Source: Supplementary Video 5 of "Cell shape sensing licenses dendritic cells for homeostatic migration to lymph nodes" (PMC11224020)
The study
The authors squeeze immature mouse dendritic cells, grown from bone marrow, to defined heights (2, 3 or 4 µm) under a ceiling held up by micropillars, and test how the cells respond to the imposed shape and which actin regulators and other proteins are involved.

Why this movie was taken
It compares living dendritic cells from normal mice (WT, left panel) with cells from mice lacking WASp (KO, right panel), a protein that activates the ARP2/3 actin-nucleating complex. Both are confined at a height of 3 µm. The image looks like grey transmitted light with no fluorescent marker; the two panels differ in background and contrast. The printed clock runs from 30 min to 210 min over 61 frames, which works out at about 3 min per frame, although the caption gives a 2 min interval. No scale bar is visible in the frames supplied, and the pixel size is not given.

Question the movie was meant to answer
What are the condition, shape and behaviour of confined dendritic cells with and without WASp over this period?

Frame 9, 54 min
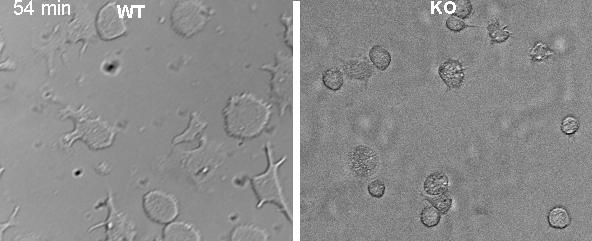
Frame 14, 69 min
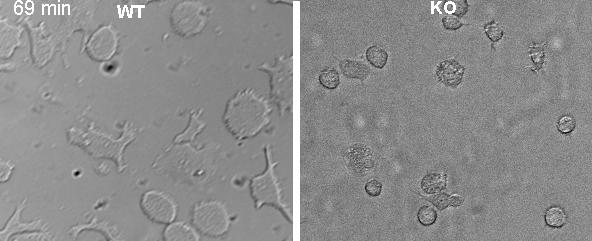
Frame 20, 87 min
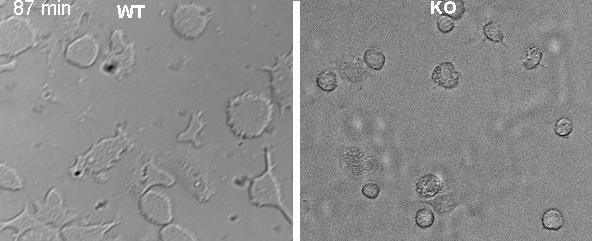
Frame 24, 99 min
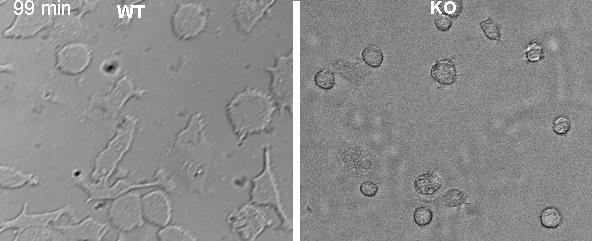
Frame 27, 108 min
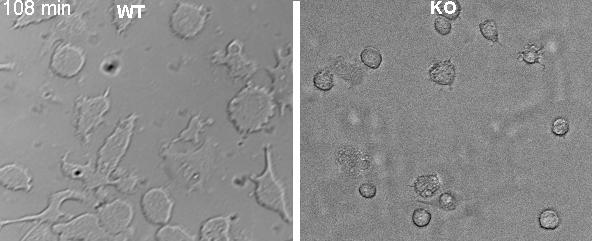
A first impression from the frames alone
One WASp-null cell behaves like a slow oscillator, with sharper contractions later. Seen: the cell is compact or refractile at about 48, 66, 102 to 111 and 141 to 162 min. Between these phases it thins until it is nearly invisible (78 to 90, 117 to 138 and after 165 min). The later contractions look more refractile than the early ones. Inference: this is more than spreading, because repeated switching suggests a relaxation cycle in which tension builds up while the cell is thin and myosin contraction then resets it. An excitable Rho or calcium system, or cycles of height sensing through the nucleus or cPLA2, could do this without WASp. With only a few irregular cycles in one cell, periodicity is not established.

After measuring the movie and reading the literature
One mutant cell collapses and re-flattens twice
Squeezed under a low ceiling, one of 13 measured dendritic cells lacking WASp flattened almost to invisibility, twice pulled back into a compact bright body and spread again, with no detectable rhythm and no evidence about the cause.

No oscillator is shown, and its cause cannot be tested in this movie: there is no reporter, inhibitor, focus series or second field of WASp-null cells. What remains is a real, irregular change of shape in one cell.

In the panel of WASp-null dendritic cells held at 3 µm, the middle cell of the lower trio is one continuous body through 61 frames. It flattens at 78-93 min, is compact at 102-114, flattens again at 120-138, is compact and very bright at 141-165, then flattens once more. That is two collapses from a flat state. Brightness and outlined area oppose each other (Spearman -0.62). Of 13 mutant cells measured, only this one brightened repeatedly, in seven runs; one other made a single long excursion and one a single-frame flicker.

Several measurements speak against the fuller story. Early bright moments at 48-66 min occur while area stays constant at 250-300 pixels, so they are flickers, not cycles, and focus or vertical position could explain them. The 72-min peak is an edge fold. Peaks do not grow steadily: they stay between 32 and 49, then one last event reaches 84 and lasts about 24 minutes. A window without hand outlines shows the 102- and 111-min events weakly or not at all. The field drifts 21 pixels; after correction the cell has moved about 30 pixels from neighbours that stay put, on a retained tail.

Peaks are 9, 9, 6, 30, 9, 33 and 18 minutes apart. No rhythm stands out over all periods (p = 0.49) or between 18 and 62 minutes (p = 0.77-0.88). The test finds simulated 36-minute pulses in 78-100% of raw traces, but in only 45% of ranked traces when timing is loose. A regular cycle is unlikely; a loose or irregularly triggered one remains possible.

The simplest account is irregular spreading and retraction of an anchored, motile cell. Dendritic cells lacking WASP or WIP are known to throw out protrusions that collapse while adhesions stay fixed. What is left as new is nearly whole-cell collapse under a ceiling, in one cell. Greater height, myosin contraction and adhesion of the tail are inferences; fading after 201 min could be thinning or death.

The paper describes these cells as alive, round and less motile and shows only fixed round examples. Its other figures that I viewed give no shape time course of mutant cells. A 2022 study of confined WASp-null dendritic cells could not be read and may already contain this.

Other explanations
1. Relaxation or excitable system (Rho, calcium, nucleus/cPLA2): about 8%. For: collapse within one 3-min step (138 to 141 min), repeated switching. Against: no rhythm; just 2 collapses from flat; last event differs in duration from the rest. No reporter. The cPLA2 version is weakened by low nuclear cPLA2 in WASp-null DCs at 3 µm (Fig. 3f), a population snapshot, not this cell. Irregularly triggered excitability is not excluded.
2. Focus or vertical position: about 10% as main cause. For: early brightness flickers at 48-66 min come without area change; cells do not always touch the upper plane (Extended Data Fig. 3); no focus series. Against: the two later collapses do change outline and area, and neighbours do not brighten together.
3. Stressed or dying cell: about 10%. For: long refractile phase, then texture falls to 6 by 201-210 min. Against: it spreads and moves its edges at 177-198 min. Death at the end is not excluded; no viability dye.
4. Different or overlapping cells: about 2%. Against: continuous frames and core-in-cell transition.

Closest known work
Nearest: PMC3037472 (opened), review: DCs lacking WASP or WIP make random protrusions that rapidly collapse into the cell body while focal contacts are very stable. Same: cell type, missing protein, unproductive spread-collapse with persistent anchoring. Differs: unconfined, edge rather than nearly whole cell. Left as new: whole-cell collapse and re-flattening with a refractile phase under 3 µm confinement, in 1 cell.
PMC1885947 (opened): WIP-null DCs; kymographs show protrusions that assemble and collapse continuously. Different gene, unconfined.
PMC6805013 (opened): confined WAVE-/Arp2/3-null neutrophil-like cells move with back-and-forth blebs; other cell, protein and scale.
PMC5436877 (opened): melanoma lamellipodia persistent, random or oscillatory, with relaxation-oscillator model; separates random from oscillatory.
The JLB 2022 study of WASp-null DCs in confinement, cited in the review file, was not returned by the searches and not read; it could already contain this.

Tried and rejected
Oscillation: spectra of brightness, log brightness and area p = 0.51, 0.17, 0.14 over all periods, with best 'periods' of 7-8 min near the sampling limit; 18-62 min band p = 0.77-0.88. Power is only 45% for ranked data at 30% jitter. Progressive sharpening: rejected except as one final event. Field-wide focus or display change: rejected, other cells do not follow. Cell replacement: rejected. Corrected from my first draft: late brightening of the upper-left cell was the white panel border entering the measuring window, so it does not count. Bottom-right KO cell does brighten, shrink and re-spread once (median 30, peak 62), so a slow single excursion is not unique to the target. The automatic area proxy in a check is noisy and was not used to compare cells.

